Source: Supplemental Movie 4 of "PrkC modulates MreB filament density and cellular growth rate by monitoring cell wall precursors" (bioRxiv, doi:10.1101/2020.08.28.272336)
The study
The authors ask how the rod-shaped bacterium Bacillus subtilis matches cell wall synthesis to nutrient conditions. They image MreB, a protein that forms short filaments on the inner side of the membrane and belongs to the Rod complex, which builds cell wall, and measure single-cell growth in different media.

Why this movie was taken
It follows MreB after a change of medium. Cells expressing MreB-mNeonGreen (strain bYS09, otherwise normal; shown in white) were grown in a slow-growth minimal medium (S750 maltose), then placed under an agar pad of rich medium (CH) at time 0. Imaging is TIRF-SIM, which shows only the cell surface near the coverslip, at 1 s intervals with 100 ms exposures. Eight panels, labelled 15, 30, 45, 60 (top row), 75, 80, 90 and 100 min (bottom row), play side by side; the labels are taken to be time after the shift. Each panel is a separate short recording, apparently of different cells. The file has 60 frames. Scale bar 1 µm.

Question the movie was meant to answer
Do the number and the motion of MreB filaments change, or stay the same, after the shift to rich medium?

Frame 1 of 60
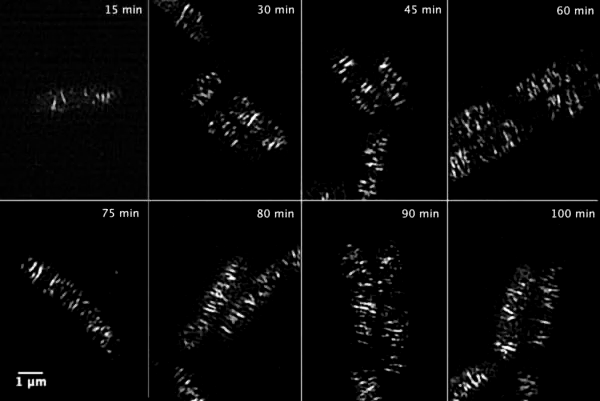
Each *B. subtilis* rod keeps its shape by building new peptidoglycan around its circumference, and MreB helps organise that work. MreB polymerises into short filaments on the inner face of the membrane, where they associate with the Rod complex, including the RodA glycosyltransferase and its partner transpeptidases. Earlier work showed that the filaments align along the direction of greatest membrane curvature, around the rod, and that wall synthesis itself drives their motion: when synthesis is blocked, they stop (PMC5854468). Moving filaments therefore report active elongation sites. A cell shifted from maltose minimal medium to rich CH could insert wall faster by assembling more filaments, by moving each complex faster, or both.

At the start of these recordings, all the cells hold MreB as discrete short filaments and spots, mostly lying across the long axis, so circumferential organisation is present from 15 to 100 min after the shift. The 15 min recording holds a single rod with about nine visible filaments, in two groups around a sparse middle, whereas most later recordings hold several rods. Per unit of visible surface it carries roughly 4 filaments per µm², at the low end of the 4 to 6 seen in most other rods, so its emptier look is not clear evidence of a shortage. Whether the filaments are moving, and how fast, cannot be judged from one frame.

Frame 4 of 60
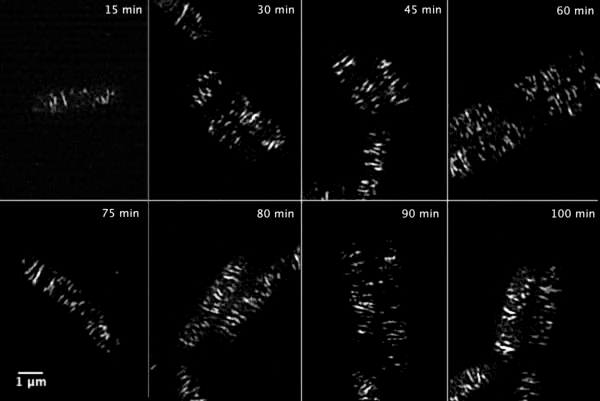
Over these 3 s, the filament arrays persist while being locally rearranged. In the 45 min cells, several bright MreB filaments can still be recognised at nearly the same place along the rod. In the 75 and 80 min cells, filaments shift slightly, brighten or fade while staying mostly crosswise. That fits Rod complexes moving around the circumference. In other work MreB travels at tens of nanometres per second (about 55 in rich medium, PMC5467245), so only 0.1 to 0.2 µm of movement is expected here, too little to compare speeds between time points. Some of the fading may be filaments entering or leaving the thin illuminated zone as they travel around the cell, rather than assembling or disassembling.

The 90 min cells dim together and then recover with much of their pattern intact, so this is probably a focus or illumination change, not mass depolymerisation. In the 15 min cell, the brightest crosswise filament in the left half keeps its brightness and begins to shift sideways across the rod, so this cell's filaments are not simply static.

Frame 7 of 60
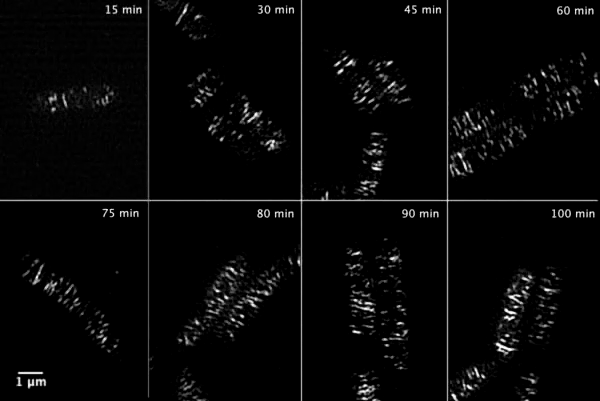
Individual MreB filaments outlast this 3 s interval. The crosswise filaments in the left half of the 15 min cell and the bright group in the lower 45 min cell remain recognisable, while neighbouring filaments shift or change brightness. The clearest 15 min filament continues its slow drift across the rod, now about 0.2 µm from where it began, as expected of a filament travelling round the circumference. This looks like a standing population of filaments whose members move steadily. Over so few seconds, speeds still cannot be compared between time points.

The 90 min cells abruptly show many more filaments along both rods within about 1 s. Movement around the cell is too slow to deliver so many at once, and simultaneous assembly in both cells is unlikely, so this probably reflects focus or contact with the coverslip. At 80 min, one cell fades as its neighbour sharpens, probably for a similar reason. A count from any one frame can therefore miss filaments.

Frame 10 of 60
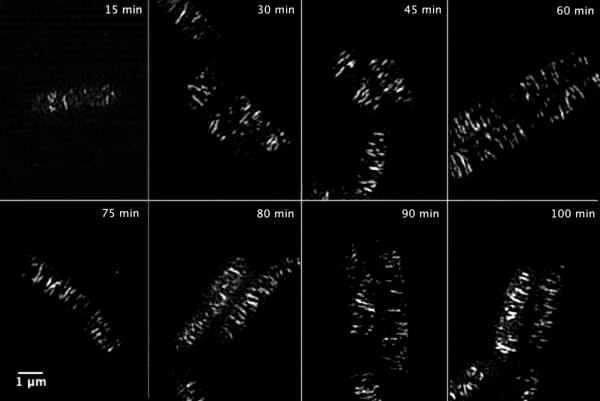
MreB filaments are being rearranged one at a time within each cell, rather than the array changing as a unit. In the 60 min cells, a pair of long crosswise filaments near one end persists through all 3 s while weaker neighbours shift or change brightness. In the lower 45 min cell, some filaments brighten as others nearby fade. A focus change should affect neighbours alike, so this local, unsynchronised change fits separate Rod complexes travelling around the rod. Filaments that can be followed since the start, as at 30, 60 and 75 min, have moved steadily across the rod's width by about 0.3 to 0.5 µm while keeping their place along its length, which is circumferential travel.

The 90 min rods dim again, most clearly toward their upper ends, while a bright midcell group stays recognisable. Loss over a broad region of both rods again points to focus or coverslip contact rather than filament loss. The 15 min cell keeps its filaments, with no visible rise in number.

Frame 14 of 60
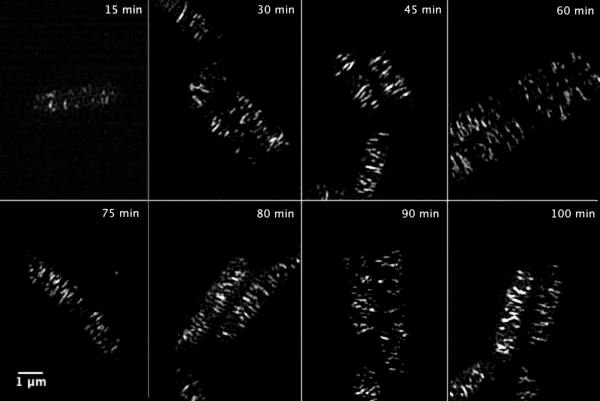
Over these 4 s the MreB array stays populated while the filaments that stand out in it partly change, and travel around the rod explains part of that change. The 15 min cell's clearest filament has now moved about 0.3 µm in 13 s, roughly 20 nm/s, from the middle of the rod's visible face toward one side. Its fading is therefore probably the start of its departure from the illuminated zone rather than disassembly. In the lower 45 min cell, one strong crosswise filament near midcell persists and slides sideways as its neighbours shift. In the 75 min cell, the brightest filaments toward the upper end give way to more numerous, weaker ones, still lying across the rod.

At 80 min, filaments sharpen along much of the left cell while the bright group in its neighbour loses prominence. The opposite changes in touching cells again probably reflect uneven focus. The 90 min cells briefly reveal more filaments, then lose some again, so this is not a sustained rise in number.

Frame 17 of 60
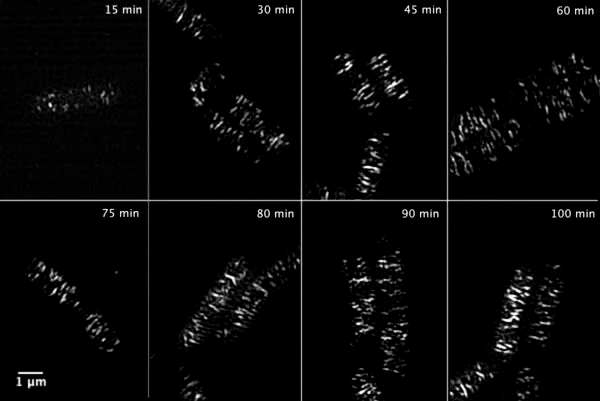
Single MreB filaments now can be followed right across the rods, and they travel both ways. In the 75 min cell, one filament has crossed about 0.65 µm in the first 14 s, near 50 nm/s, while another a little farther along the rod is moving in the opposite direction. Neither drifts much along the cell. Independent, oppositely directed travel is what separate Rod complexes on neighbouring circumferential paths should show.

In the left 90 min cell, a compact spot in the upper half becomes a crosswise line spanning much of the rod's visible width. It remains clear while the surrounding filaments dim and then return, so local rearrangement is more likely than a focus change. Filaments travelling around the rod may have come into line there, though one filament could also have lengthened. Near the upper end of the left 80 min cell, signals join into a bright, angled shape, probably two filaments meeting; a single bent filament cannot be excluded.

The 90 min count rises, falls and rises again within 3 s, so it still gives no evidence of net assembly.

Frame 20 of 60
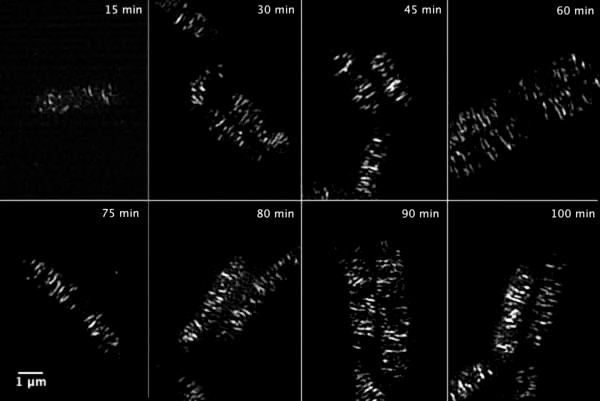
The composite shapes MreB formed at the last time point come apart within a second or two, as expected if each filament moves independently. In the left 90 min cell, the line that spanned the rod breaks into several short, slightly tilted strokes at the same level. That favours separate filaments briefly in line and weakens my suggestion that one filament had lengthened. The angled shape in the left 80 min cell straightens into a single crosswise filament within 1 s, then shortens. A passing overlap explains this better than a stable bent filament, though loss of one arm by depolymerisation or dimming would look similar.

The 15 min cell's filaments also move in both directions, some of them past each other within one group, so its Rod complexes are active soon after the shift. Its former brightest filament has dimmed on reaching the rod's side. In the lower half of the 75 min cell, scattered spots give way to clearer crosswise filaments, through rearrangement or better focus. Net assembly is not resolved.

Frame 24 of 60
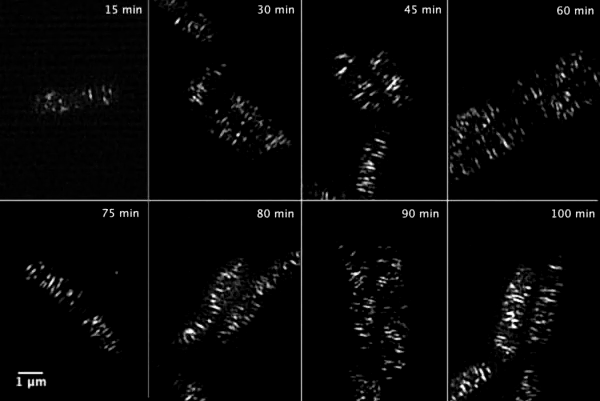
The MreB arrays keep turning over locally without any lasting gain in filament number. In the lower 45 min cell, filaments that briefly merge near midcell separate into distinct crosswise strokes, giving a more regular ladder. In the right 80 min cell, a crowded, curved group toward the lower end likewise spreads into more evenly spaced filaments. Both fit neighbouring Rod complexes moving independently on closely spaced paths, although sharper focus could contribute. Over the first 24 s, filaments that move steadily have median speeds of about 40 nm/s at 15 to 45 min and about 50 nm/s at 60 to 100 min, from 11 to 26 filaments per time point. That hints at faster travel later, but each time is one or a few cells.

The 75 min rod keeps a filament-free stretch near its middle as filaments on both sides move. This may be where two sister cells meet, or a division site with membrane lifted away from the coverslip; without a membrane marker these cannot be separated.

The 90 min rods lose filaments progressively along both cells, again probably through focus, while a tilted group in the left cell persists.

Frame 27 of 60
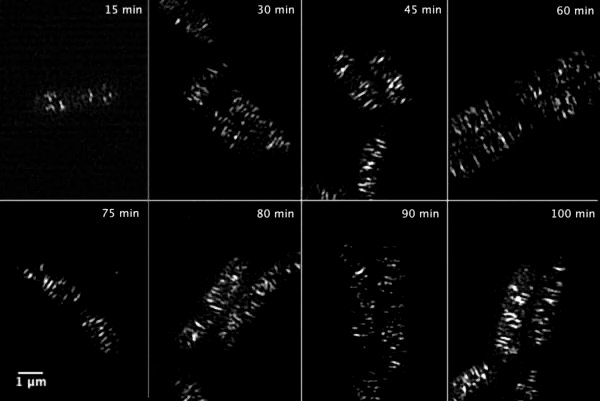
MreB filaments in the left 100 min cell move together in one place while separating in another, as expected of Rod complexes moving independently on closely spaced tracks. In its upper half, neighbouring crosswise strokes close into a compact bright cluster within about 2 s, while the crowded midcell group opens into distinct, slightly curved strokes. A focus change alone would not easily do both within one rod, though overlapping diffraction-limited signals could exaggerate the merging.

Both 90 min rods dim sharply within 1 s, then partly recover over the next 2 s with many filaments at the same levels. That again argues against disassembly. The tilted group in the left rod resolves into one bright oblique stroke, about 30° off the direction around the rod at that point, so local alignment can depart from strictly circumferential.

In the 15 min cell, spots brighten at one end as the filaments at the other weaken, as expected when filaments keep moving in and out of the visible face, with no net change in number.

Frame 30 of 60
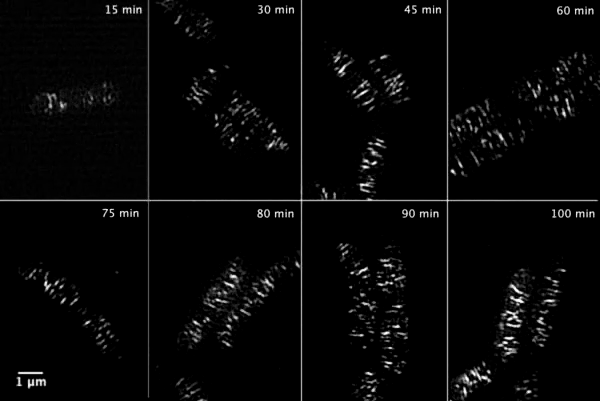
MreB in the right 80 min cell briefly forms a small closed loop that opens into an arch and then resolves into neighbouring crosswise strokes, all within about 2 s. A stable ring or strongly bent filament would be unlikely to vanish so fast. Adjacent filaments passing on closely spaced tracks, their signals touching for a moment, explain it better, though motion during SIM acquisition could distort the shape. The compact cluster in the left 100 min cell likewise reopens into separate strokes, so it was probably transient crowding rather than lasting bundling.

Both 90 min rods stay sparse for 1 s, then fill with filaments along most of their length in the next. Their simultaneous return again suggests focus or coverslip contact, not a burst of assembly. The left rod's oblique signal persists through the change, now appearing as closely spaced tilted strokes.

Halfway through, steadily moving filaments have median speeds of about 35 to 44 nm/s at 15 to 45 min and 47 to 54 nm/s at 60 to 100 min. The 15 min cell is the slowest, though from only 11 filaments in one rod.

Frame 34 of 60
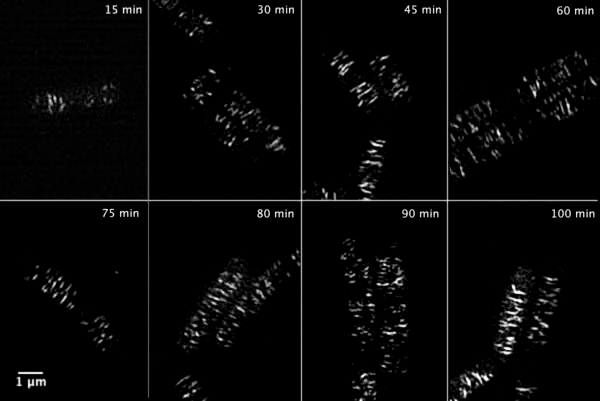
The MreB array in the left 100 min cell becomes partly more ordered over these 4 s. Its tangled midcell group, with strokes crossing at angles, loosens into mostly crosswise filaments with some branching left, while the crowded lower end resolves within about 2 s into a few stacked strokes. A bent signal in the upper half persists throughout, so the change is local, as expected if separate Rod complexes move along neighbouring circumferential paths. That bend lasts longer than the loop at 80 min, so either a slower-separating overlap or a filament truly tilted off the circumference could explain it.

In the left 90 min rod, the oblique signal fades over the last 2 s as nearby filaments also weaken, so departure and defocus cannot be separated. The left 80 min cell shows a more even ladder toward its lower end, perhaps through better focus. In the 15 min cell, filaments continue to cross the rod in both directions within the two groups, and the middle stays sparse.

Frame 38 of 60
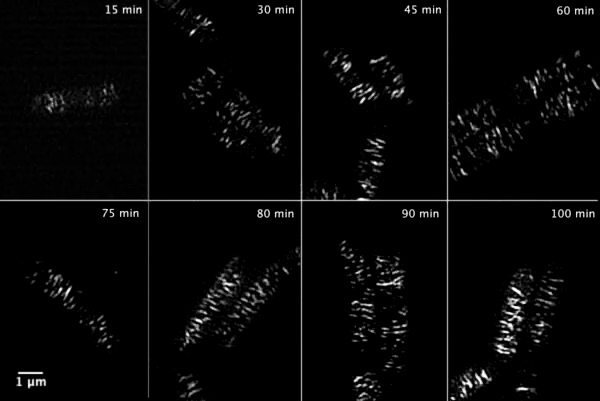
MreB in the 90 min cells comes into clearer circumferential order over these 4 s. In the left rod, scattered spots near midcell give way within about 2 s to a short stack of crosswise strokes that then persists. In the upper part of the right rod, a looped, angled group passes through a bright branched shape and resolves into long crosswise lines. These rods stay populated while this happens, so filaments coming into line on neighbouring paths explain it better than the whole-cell dimming seen earlier, though sharper focus may help and filament growth cannot be excluded. Below those lines the right rod keeps a nearly empty stretch, like the one at 75 min and possibly also a junction between sister cells.

In the left 80 min cell, strokes in the upper half join into a small branched signal, probably another overlap, while filaments at the lower end of its neighbour fade. At midcell in the left 100 min cell, strokes come to cross as an X.

No lasting rise in number appears at any time point. Steadily moving filaments remain slower at 15 to 45 min (medians 34 to 38 nm/s) than at 60 to 100 min (46 to 53 nm/s).

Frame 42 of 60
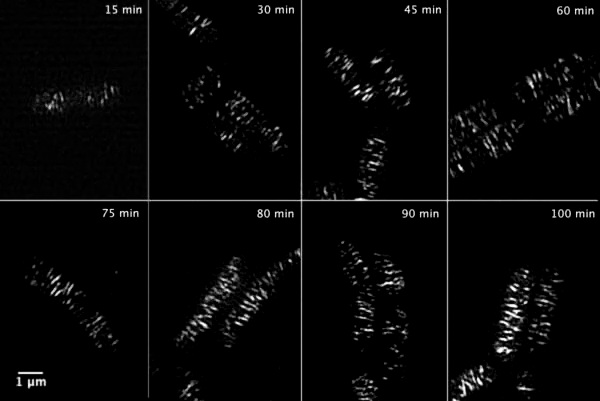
MreB crowding resolves into separate crosswise filaments in some places but not others. In the left 80 min cell, the branched signal in the upper half lasts about 3 s, then gives way within 1 s to short neighbouring strokes, which supports my reading of it as an overlap rather than a branched filament. In the lower 45 min cell, a knot of signals near one end also loosens into separate spots while a bright filament near midcell persists. At midcell in the left 100 min cell, by contrast, the X-shaped crossing holds its form for all 4 s. Two filaments passing in opposite directions at the usual speeds should already be parting, so these may be slow, stalled or tilted filaments.

In the right 80 min cell, the lower end that had faded regains a ladder of filaments over about 3 s. Refocusing probably explains this better than new assembly, so the earlier fade was unlikely to be lasting loss. Both 90 min rods thin out, again probably through focus, though the right rod's long crosswise line and the left rod's midcell stack remain recognisable.

Two or three strokes stand out again in the 15 min cell, so part of its changing count is visibility.

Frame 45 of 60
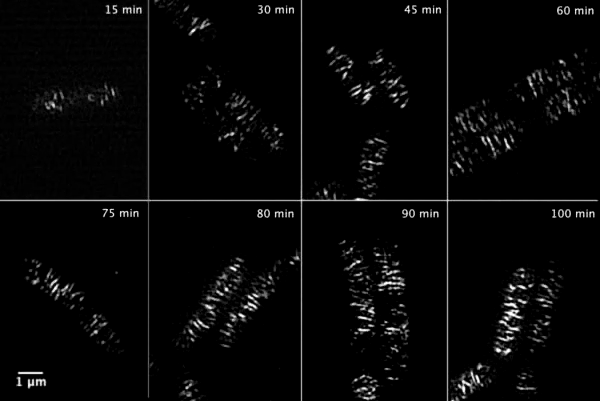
MreB in the right 90 min rod keeps its long crosswise line for all 3 s while parallel filaments become clearer around it, forming a stack. The persistent line shows that some filaments, or close-set groups of them, outlast the brightness swings. Both rods fill again by the end, so refocusing explains the higher count better than new assembly, and the earlier thinning was not lasting loss.

In the left 100 min cell, the compact bright cluster at the lower end loosens over about 2 s into smaller strokes, while the X at midcell is still there after some 6 s. This rod thus mixes freely rearranging filaments with signals that stay put.

In the 15 min cell, a spot appears between the two filament groups, then becomes a small open ring. At this signal level, defocus or SIM reconstruction is likelier than a curved filament. Several crosswise strokes at one end are clearer. Median speeds keep their order, about 33 to 38 nm/s at 15 to 45 min against 47 to 52 nm/s later.

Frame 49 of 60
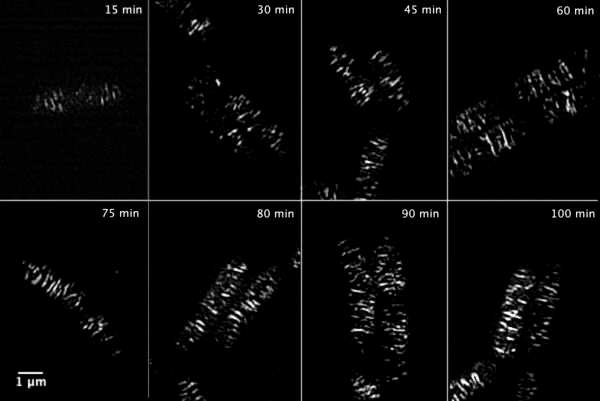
MreB filaments at 60 min come into line as long crosswise strokes. In the lower-left cell, short neighbouring strokes give way over about 4 s to two parallel lines, apparently bridged by a weaker signal. Filaments travelling on the same or adjacent circumferential paths could line up end to end like this; lengthening by polymerisation is possible but cannot be separated from it at this resolution.

The reverse happens in the right 90 min rod. Its stack thins to mainly one long line, which then breaks into shorter, tilted strokes as both rods stay well filled with signal. Since the rod is not dimming when the line breaks up, this probably reflects several close-set filaments parting. A lower crosswise line in the left rod persists throughout. In the left 100 min cell the midcell X also remains recognisable, about 10 s after it formed, far longer than the overlaps elsewhere.

At 30 min, a compact spot near one end of the upper-left rod, already visible at the start of this interval, brightens and hardly moves, so it could be a slow or stalled filament. The small ring at 15 min disappears, supporting an imaging origin.

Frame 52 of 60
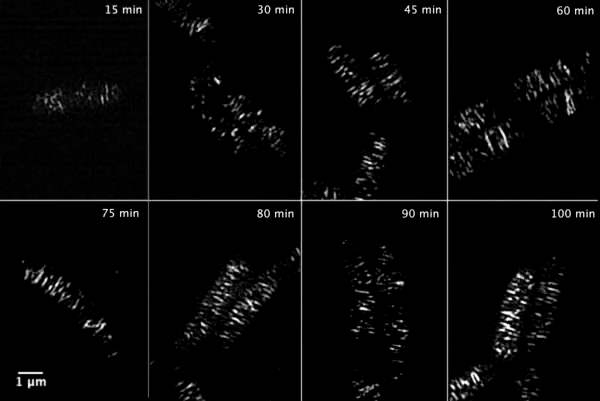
MreB filaments again keep their positions in some places while neighbouring signals rearrange. In the lower-left 60 min cell, the two parallel crosswise lines last all 3 s, so whatever lined them up, the arrangement is not just a momentary alignment. The compact spot at 30 min also persists without dimming and barely shifts, so it is probably a real, slow filament or small group rather than noise.

Just below the filament-free stretch in the 75 min cell, separate strokes join over about 2 s into a bent, bright signal. As earlier joined shapes came apart, an overlap of neighbouring filaments is likelier than one bent polymer.

Both 90 min rods thin, again probably through defocus, and the left rod's lower line breaks into shorter strokes as they dim. A spot at the right rod's outer edge brightens early and stays bright, suggesting local filament arrival or crowding there. In the 15 min cell, faint strokes now fill the space between the two groups, but at this signal level they do not establish assembly. Steadily moving filaments have medians of about 30 nm/s at 15 min, near 39 at 30 and 45 min, and 45 to 52 later.

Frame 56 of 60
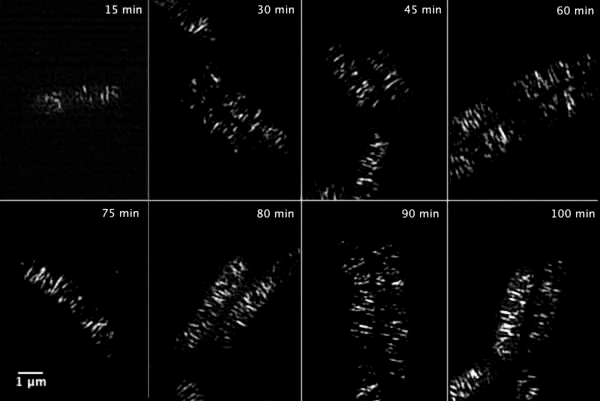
MreB filaments in the lower 45 min cell build a crosswise line near one end over about 4 s, as short, weak strokes give way to one bright signal. The brightening is stepwise and local, while strokes elsewhere in the cell rearrange, so filaments converging on one circumferential path, or one lengthening by polymerisation, fit better than refocusing.

Elsewhere, joined signals come apart. The bent signal at 75 min loosens into several strokes over about 2 to 4 s, supporting my overlap reading. The two parallel lines in the lower-left 60 min cell reduce to mainly one, so that arrangement was longer-lived but not fixed. The 30 min spot stays in place and lengthens into a short stroke.

Both 90 min rods regain filaments, so the earlier thinning was again not lasting loss. In the left rod, an oblique stroke appears near the upper end and persists for about 2 s, while spots lower down become stacked crosswise lines. Strokes at one end of the 15 min cell sharpen without a clear rise in number.

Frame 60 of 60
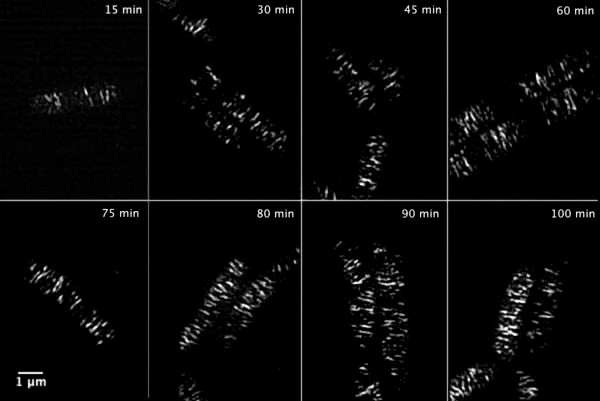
MreB arrays stay populated and mostly crosswise to the end, with filaments still travelling around the rods. In the lower 45 min cell, the newly built line meets neighbouring strokes within about 2 s and forms a bent signal that lasts to the end, probably filaments touching on adjacent paths. In the left 90 min rod, oblique strokes near the upper end become several parallel tilted lines, above a curved stroke that strengthens over about 2 s. The upper end of that rod leans about 15° from its lower half, so much of the tilt follows a bend in the cell. At 80 min, the right cell's lower end stays faint as strokes sharpen farther up, again probably uneven focus.

Over the full minute, filaments move across the rods in both directions at every time point. Median speeds are 29 nm/s at 15 min (20 filaments), 39 and 40 at 30 and 45, 44 at 60, and 48 to 51 from 75 to 100 min, so travel is faster in the later cells, though each time is only one or a few cells. Filament number per area shows no clear rise, either within a recording or between 15 min and later.

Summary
*B. subtilis* elongates through Rod complexes, which insert peptidoglycan around the rod. Earlier work showed that MreB filaments align along the direction of greatest membrane curvature and that synthesis drives their motion (PMC5854468), so moving filaments report active elongation sites. In every recording, from 15 to 100 min after the shift to rich medium, MreB forms short, separate filaments lying mostly across the cell. Single filaments can be followed across the visible face, up to 0.9 µm, in both directions and with little drift along the rod.

Neighbouring filaments meet, line up and separate, usually within 1 to 4 s, as independently moving complexes should. Some fading is a filament reaching the side of the rod, as at 15 min; assembly and disassembly may contribute elsewhere. Large swings in visible number, especially at 90 min, affect whole rods and reverse, so they probably come from focus. No recording shows a lasting rise in number.

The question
Number: this movie shows no clear change. The 15 min recording looks sparse mainly because it holds one rod with an empty middle. Per area it shows about 4.6 filaments per µm², against 4.6 to 6.2 in other rods. Crowded filaments merge, and the same count barely separates steady maltose from CH cells (Supplemental Movie 1), so a real rise could be missed.

Motion: it continues throughout and is faster in the later cells. Median speeds of steadily moving filaments are 29 nm/s at 15 min (20 filaments), 39 at 30, 40 at 45, 44 at 60 and 48 to 51 from 75 to 100 min (38 to 70 filaments each from 60 min). Steady maltose and CH cells gave about 27 and 59 nm/s. These are few cells, neighbours in one recording differ by about 10 nm/s, and there is no pre-shift recording, so the trend may not hold for the population. Published work disagrees: one group found constant density and rising speed after a similar shift (PMC5467245), while this study's supplement, from a larger sample, reports rising density and constant speed. Tracking many cells from before the shift would settle it.

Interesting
1. The 75 min rod keeps a stretch of about 0.8 µm near its middle almost free of filaments (frames 14, 30, 45), and the right 90 min rod has a similar, shorter one. No filament is seen crossing either. They may be division sites or junctions between sister cells, where Rod complexes are excluded or the membrane lifts away. The gaps are fairly certain, their cause is not. A membrane dye and labelled FtsZ would separate these.

2. Near the upper end of the left 90 min rod, filaments lie tilted (frames 30, 60). The rod leans by about 15° there, and averaged over the recording its filaments lie within about 10° of the local circumference, so curvature alignment is probably intact. The oblique stroke near frame 27 is an exception, about 30° off. Measuring angles against a membrane-derived axis would test this.

3. An X-shaped crossing at midcell of the left 100 min cell holds for about 10 s (frames 39 to 49), longer than filaments passing in opposite directions should overlap. That rod also moves more slowly than its neighbour (about 41 against 53 nm/s), and a spot at 30 min stays nearly in place for 18 s. These may be stalled complexes, perhaps short of substrate or partner enzymes, but confidence is low, since dense signals can merge. Imaging MreB together with single RodA or Pbp2a molecules would show whether stalled filaments lack active synthases.

